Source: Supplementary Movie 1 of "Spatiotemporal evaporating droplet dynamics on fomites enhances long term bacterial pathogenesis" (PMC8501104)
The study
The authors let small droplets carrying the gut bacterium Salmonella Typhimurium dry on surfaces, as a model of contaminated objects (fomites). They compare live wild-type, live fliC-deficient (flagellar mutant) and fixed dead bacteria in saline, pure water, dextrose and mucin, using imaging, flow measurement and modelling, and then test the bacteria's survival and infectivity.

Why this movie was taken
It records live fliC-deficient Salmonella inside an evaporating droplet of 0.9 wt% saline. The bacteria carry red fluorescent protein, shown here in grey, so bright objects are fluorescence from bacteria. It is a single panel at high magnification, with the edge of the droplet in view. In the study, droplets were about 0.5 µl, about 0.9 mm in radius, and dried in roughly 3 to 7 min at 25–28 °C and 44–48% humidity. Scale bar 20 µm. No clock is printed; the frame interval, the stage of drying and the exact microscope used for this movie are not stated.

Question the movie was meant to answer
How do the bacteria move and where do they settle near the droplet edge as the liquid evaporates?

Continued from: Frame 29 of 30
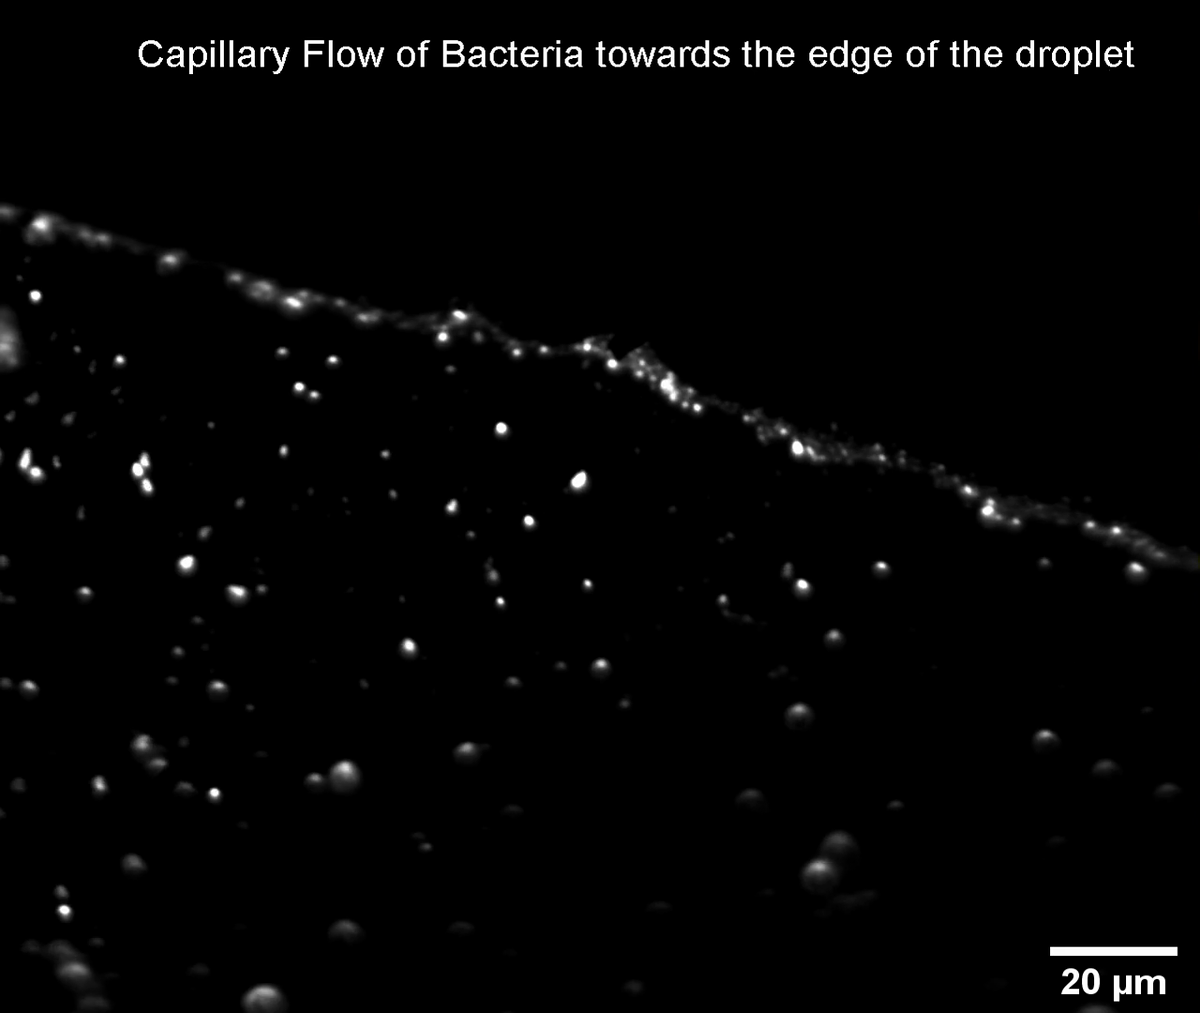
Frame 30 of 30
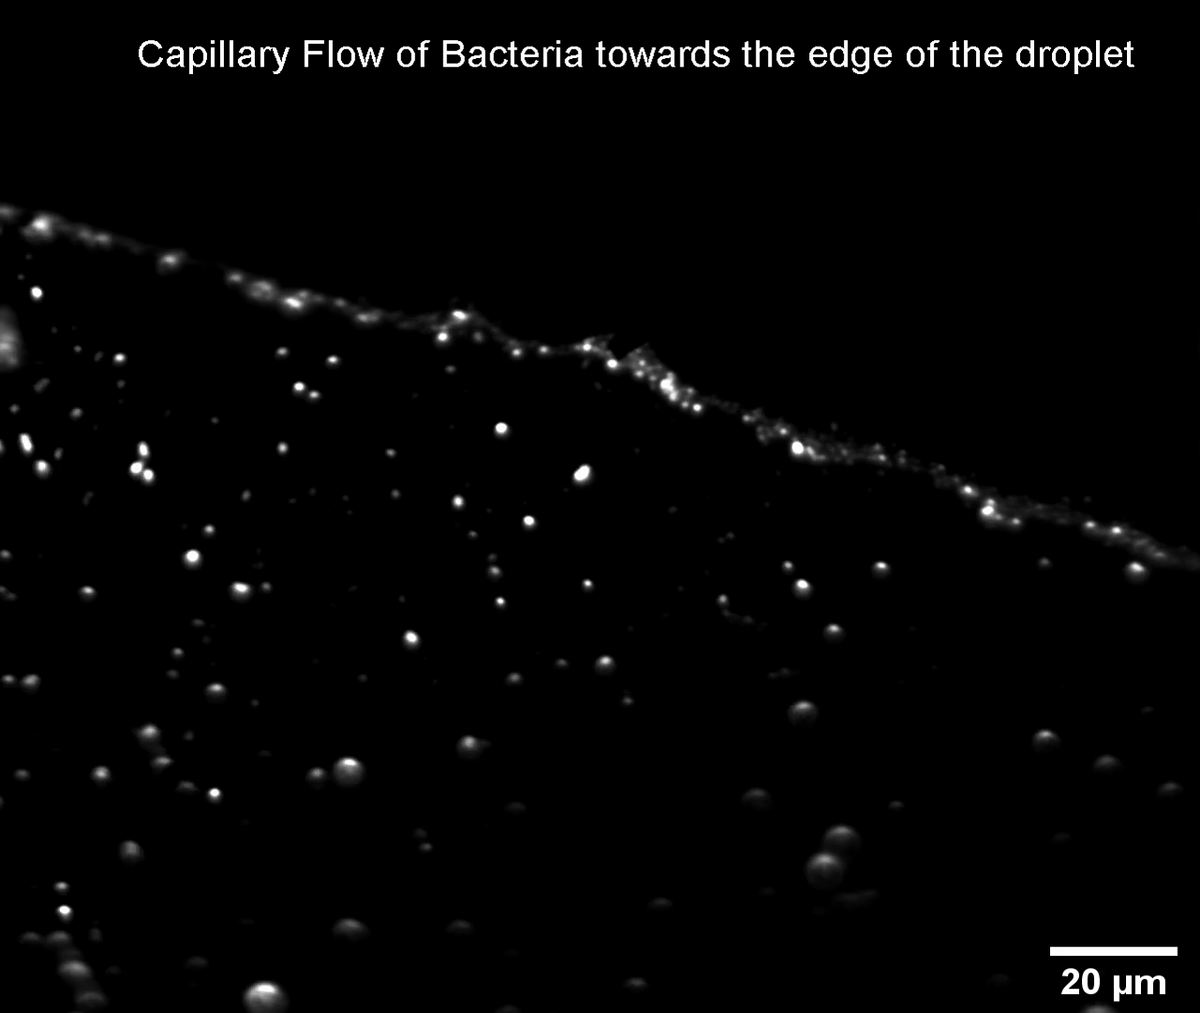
Capillary flow is still carrying FliC-deficient cells rimward as the movie ends, at a low but no longer clearly falling pace. Most moving cells advance about 0.7–1.5 µm in this single step, comparable per step with the last interval. The band gains no clear new cell, and its margin holds still.

Uneven transport settles two earlier ambiguities. The far-left pair separates from about 2.7 to 4.7 µm as its leading rod travels nearly 3 µm, so overtaking fits better than tumbling as a unit. In the nearby trio, the middle body barely moves while the front one pulls away and the rear one closes in, favouring separate cells over a linked pair; wall drag may be holding the middle one.

The four spots inside the left rim and several interior cells remain fixed, as expected for adhesion; about a third of the cells that can be followed inside the rim are now still or nearly so. With suspended cells still in transit, final drying and deposition remain unseen. The shared rimward drift suggests flow dominates positioning, but residual swimming cannot be excluded here.

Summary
Evaporation of a saline droplet draws liquid to its rim, and this outward flow carries FliC-deficient Salmonella with it. No clock is shown, so times are frame numbers. At frame 1 a thin, patchy band of bacteria already lined the contact line. Through about frame 22, suspended cells advanced on nearly parallel paths, and many joined the band and stayed. They separated, overtook and briefly overlapped one another, as expected if cells ride liquid layers moving at different speeds. Few apparent pairs proved to be lasting links.

The band was not fully fixed. Until about frame 20 its outer margin crept inward, by about 1.5 µm on the left and 3 µm on the right, and then held. Transport also weakened: the typical moving cell covered about 2–3 µm per frame step early (the fastest about 5) but about 1 µm at the end, with no late surge. From frame 22 few new captures were seen, while more interior cells stopped, probably adhered to the substrate. Suspended cells are still moving when the movie ends. RFP shows cell position, not survival, salt crystals or the liquid's edge.

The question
The movie answers this partly. It shows clearly that these bacteria move toward the rim, mostly on shared headings without visible reversals (frames 1–5, 8–10, 18–20), and settle along the inner face of a narrow, uneven band (captures in frames 8, 9, 11, 14, 19–21 and 27). It also shows a second resting place: cells that stop on the surface inside the rim (mainly frames 20–30). Flow best explains the drift, but residual FljB-driven swimming is not excluded. This movie has no wild-type or dead cells; in a companion movie, one of each also travels to a saline droplet's edge, which fits passive transport. The final deposit, and the fate of cells still suspended at frame 30, are not seen.

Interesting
1. Moving cells stop short of the band. Four left-hand rods that travelled together halted 10–16 µm inside the rim by frame 26, and two right-flank cells halted by frame 24, about 6 and 18 µm inside. Concentrated salt could screen surface charge and promote adhesion, or the thinning liquid could press cells onto the substrate. The arrest is fairly certain, its cause is not. Test: vary salt and surface coating, compare dead cells, and image height.

2. The deposited band creeps inward, then stops. The contact line may recede slightly, or it may stay pinned while the falling wedge pushes cells inward to where the liquid is as thick as they are. The movement is fairly certain, its cause open. Test: image the liquid edge in transmitted or reflected light alongside RFP.

3. Transport slows instead of surging. Rim salt might reduce evaporation; it also generally drives surface liquid toward the contact line [PMC9682619], so cells near the substrate could meet a return current. More cells near the substrate would also look slower. I am fairly sure of the slowing if frame spacing is constant, unsure of the cause. Test: track inert beads at known heights in saline and water.

4. Blurs and streaks give way to compact spots, first near the rim and then deeper. A thinning layer and less motion smear are likelier than osmotic shrinkage; confidence is moderate. Test: three-dimensional imaging with membrane and viability dyes.

